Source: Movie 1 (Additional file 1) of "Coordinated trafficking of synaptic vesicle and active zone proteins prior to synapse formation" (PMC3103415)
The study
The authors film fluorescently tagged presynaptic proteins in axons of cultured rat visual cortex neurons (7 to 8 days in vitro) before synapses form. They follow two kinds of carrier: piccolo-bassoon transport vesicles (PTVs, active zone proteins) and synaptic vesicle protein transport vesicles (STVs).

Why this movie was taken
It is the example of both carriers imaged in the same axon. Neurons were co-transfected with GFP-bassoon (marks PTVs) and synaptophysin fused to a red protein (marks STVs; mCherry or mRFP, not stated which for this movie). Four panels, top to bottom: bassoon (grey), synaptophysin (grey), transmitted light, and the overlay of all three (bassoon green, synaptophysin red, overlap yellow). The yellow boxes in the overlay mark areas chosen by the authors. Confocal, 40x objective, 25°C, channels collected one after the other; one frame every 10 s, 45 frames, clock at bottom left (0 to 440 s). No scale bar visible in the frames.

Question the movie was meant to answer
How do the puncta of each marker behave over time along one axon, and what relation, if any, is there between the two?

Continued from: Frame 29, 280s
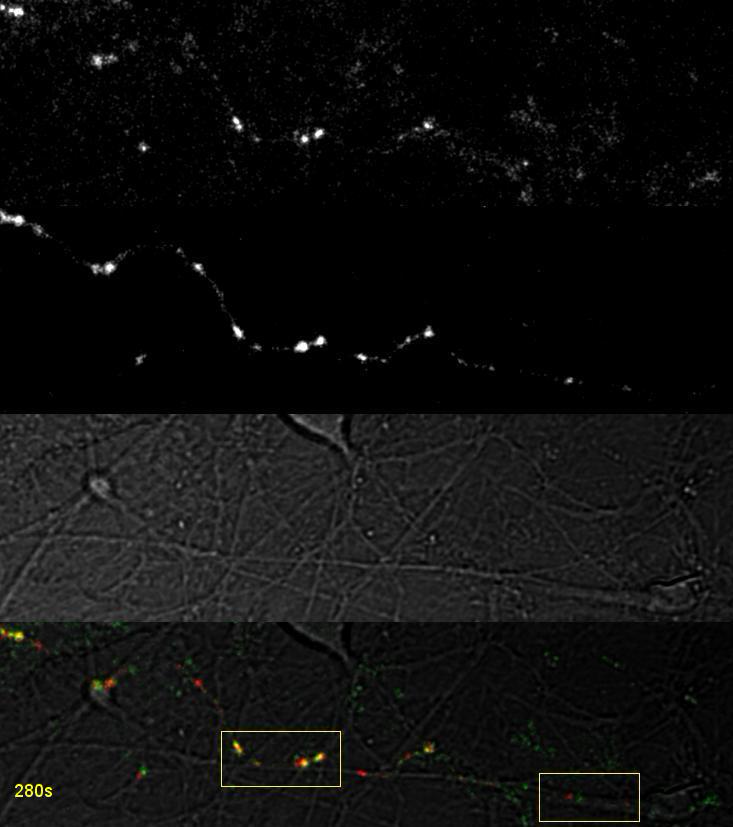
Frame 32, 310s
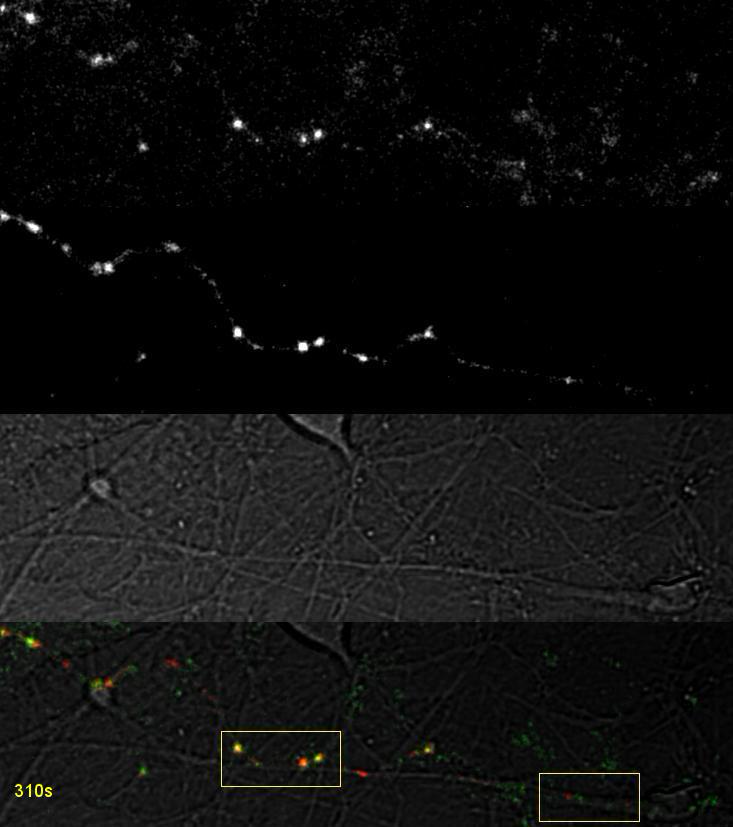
The axon is now moving another mixed deposit, the one at the far end of the imaged axon, beyond the winding segment and beyond a separate mixed pair that stays still. Bassoon and synaptophysin both creep toward the winding segment by 300 s, then take a clearer step by 310 s, still overlapping. This adds a site outside the boxes where PTV and STV material moves together. A fainter synaptophysin bead runs ahead without detectable bassoon, so STV material here probably also travels on its own.

The STV punctum on the winding segment advances away from the left box by 290 s, slips back by 300 s and advances further by 310 s, still with no bassoon of its own. Probably kinesin and dynein compete on this carrier, and these reversals need no detectable PTV, although a second STV could contribute.

The main packet compacts in both channels. Its shed punctum barely moves in bassoon while its synaptophysin smears along the axon, so that PTV probably remains paused. The parked pair holds its place, and the right-box pair also stays parked, its two markers slightly apart.

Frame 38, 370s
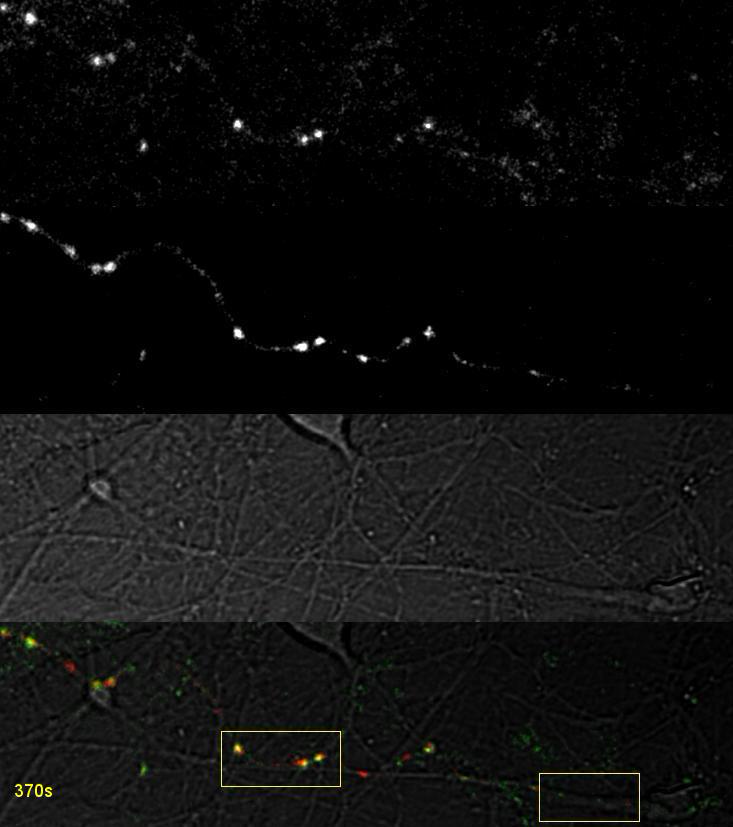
The axon delivers travelling STVs to sites where PTVs are already parked. The STV punctum on the winding segment spreads into a streak by 330 s and reaches the still mixed pair beyond it by 340 s. Synaptophysin there rises in the nearer member at 340–350 s, then in its neighbour at 360 s, and falls back by 370 s, while bassoon in both stays in place. The traveller never shows bassoon of its own, so it probably crossed between PTV sites alone and was held only briefly. The deposit at the far end, which had moved at 310 s, has parked.

The right-box pair makes a small joint shift. After 320 s bassoon and synaptophysin both move toward the left box, bassoon further, and the two end superimposed by 350 s. Synaptophysin dims as they move, while a bead appears just outside the box and settles beside a bassoon spot on the axon. Some STVs have probably passed from one PTV site to the next.

In the left box, the shed punctum's synaptophysin moves toward the parked pair between 350 and 370 s, and the nearer member lengthens to meet it. Its bassoon becomes too faint to tell whether the PTV went along. The main packet and the parked pair's bassoon hold still. Beyond that box, a synaptophysin bead that already stood beside the far cluster steps away from it by 370 s with hardly any bassoon.

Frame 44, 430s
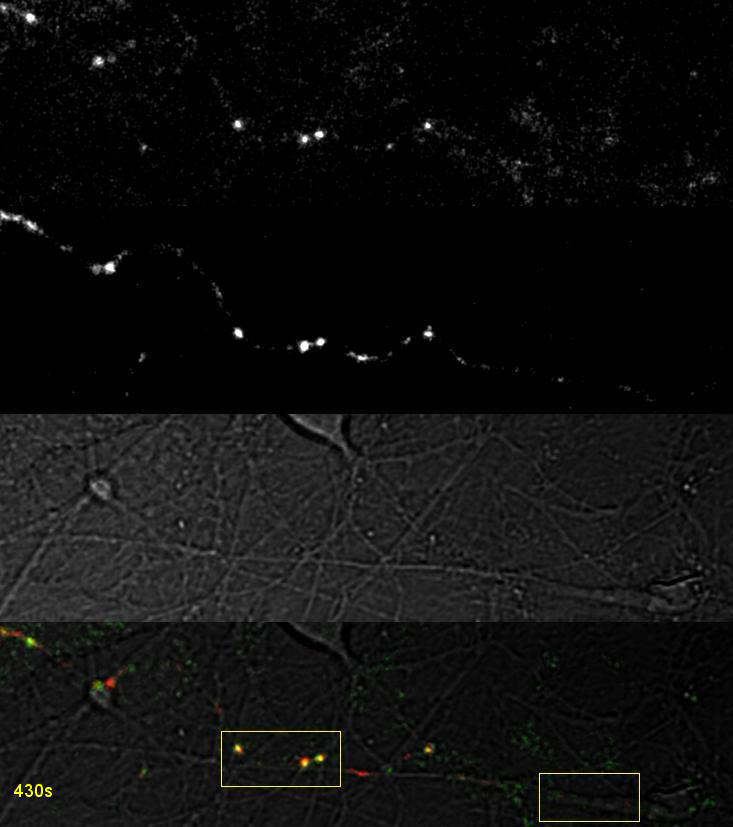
The axon keeps exchanging STV material between PTV sites that stay parked. In the left box, a synaptophysin punctum stands clear of the parked pair by 380 s and pauses through 390 s, while the nearer member loses about a fifth of its synaptophysin. It steps back against that member by 400 s and fades there as the member recovers, leaving a faint remnant beside it at 430 s. No bassoon spot follows, and the bassoon pair holds still, so the capture I described earlier is reversible. The site probably retains STVs only loosely.

Toward the far end of the axon, the synaptophysin bead that had been lying ahead of the end deposit turns back by 380 s, pauses at 390–410 s and merges with that deposit by 420 s, without detectable bassoon. STVs can therefore leave a parked PTV site and return to it. In the mixed pair between there and the winding segment, one member's synaptophysin dips at 430 s, too briefly to call a separation of the markers.

PTVs can probably also move with little STV material: between the left box and the far cluster, a small bassoon spot steps toward the synaptophysin-rich cluster by 420 s with only weak synaptophysin beside it. In the right box the faint pair stays parked, its two markers superimposed.

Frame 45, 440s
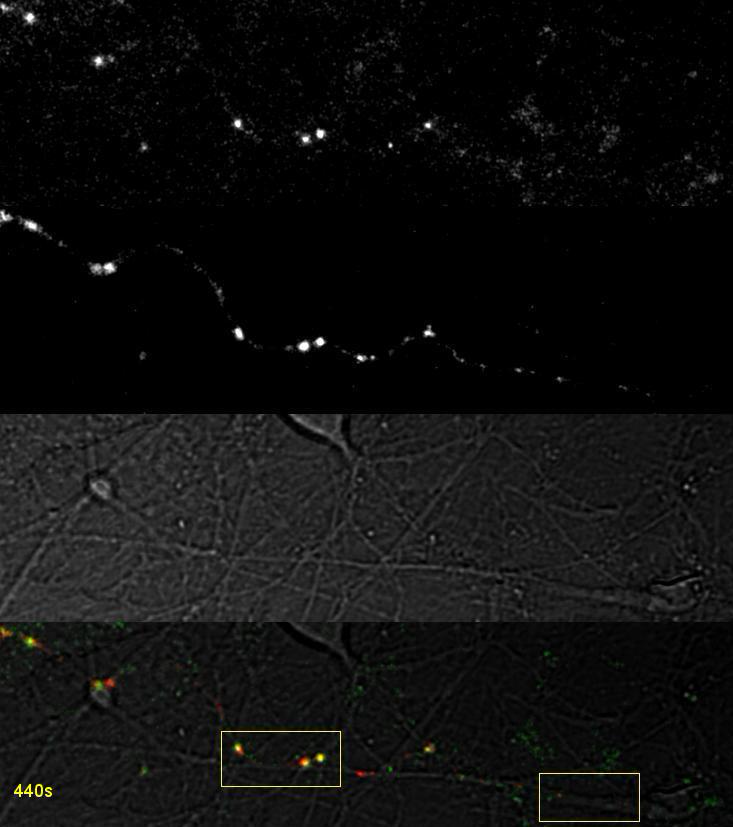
The axon ends the movie with its bassoon deposits parked while small amounts of synaptophysin keep flickering around them. In the mixed pair beyond the winding segment, the member that dimmed in synaptophysin at 430 s is back within its usual range, so that dip reported no lasting loss of STVs. The main packet and the parked pair hold their places with both markers still overlapping. The small bassoon spot near the synaptophysin-rich cluster also stays put, and the right-box pair remains parked, faint in both markers.

Over the whole movie, PTV and STV material often moved, reversed, split and paused together, more than chance encounters would readily explain. The coupling was not obligatory: STVs also travelled without detectable bassoon and exchanged between stationary PTV sites. A loose, reversible link or shared motor control would fit both behaviours, and these images cannot distinguish them.

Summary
This young cortical axon carries active zone material (bassoon, on PTVs) and synaptic vesicle material (synaptophysin, on STVs) in intermittent runs, probably driven by kinesin and dynein on microtubules. In the left box, a mixed deposit splits by 40 s. One packet moves toward the winding segment with both markers and stops by 80 s, while its neighbours stay parked to the end. That packet sheds a smaller mixed punctum at 110 s, takes it back at 210–220 s and sheds another by 270 s, so it probably holds several carriers.

In the right box, both markers advance toward the left box from 80 s, turn back at 110–130 s and turn again at 150 s. The packet then divides. One part leaves the box and stops with both markers at 200 s, until both weaken after about 230 s. The other parks in the box with both markers to the end, apart from a small joint shift at 330–350 s. A mixed deposit at the far end of the imaged axon also steps forward at 310 s.

STV material moves more freely. It leaves the main packet without detectable bassoon around 230–250 s and reaches a different, stationary mixed pair beyond the winding segment by 340 s. It leaves the parked pair in the left box at 380 s and returns by 400 s.

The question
The movie answers the question partly. Puncta of both markers move intermittently, reverse, split and regroup, and many pause for minutes. Bassoon and synaptophysin often do this together: the left-box run at 40–80 s and the right-box run and turns at 120–160 s are the best evidence, and the division, run and shared pause at 170–230 s support them. Matched starts, stops and turns make chance encounters unlikely.

Coupling is incomplete, as the bassoon-free STV at 230–340 s shows. Faint bassoon could escape detection, however, and sequential imaging at 10 s intervals cannot resolve exact offsets. One axon cannot show how common pairing is. Overlap cannot distinguish single vesicles with both cargoes from packets of separate vesicles, both of which have been proposed from other work (PMC10527734), or from shared motor control.

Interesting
1. Parked PTV sites exchange STVs. Synaptophysin reaches or leaves sites where bassoon stays still: the near member of the parked pair gains more than a third at 260 s, then loses about a fifth at 380 s and recovers it by 400 s. PTVs could act as loose capture sites, although an unseen feature of the axon could hold both. Confidence is moderate. Photoactivating synaptophysin at one site, then comparing its capture at bassoon-positive and bassoon-negative sites, would test this.

2. Mixed packets split and regroup (110–130, 170–200, 210–220, 270 s), and in the right box both halves keep both markers. They may be reversible clusters of carriers held by tethers. I am fairly confident of the splitting, but not of the mechanism. Faster simultaneous two-channel imaging followed by correlative electron microscopy would show whether separate vesicles lie together.

3. The axon may have preferred stopping places. The packet parks from 80 s near the foot of the winding segment, where synaptophysin was already clustered at 0 s, and the parked pair never leaves. Local microtubule ends or adhesion could cause this; confidence is low. In similar cortical cultures, contact with neuroligin-1-expressing cells lengthened STV pauses but not PTV pauses (PMC4049477). Longer imaging with a microtubule plus-end marker, then staining for postsynaptic proteins, would show whether pauses recur there and whether synapses form.

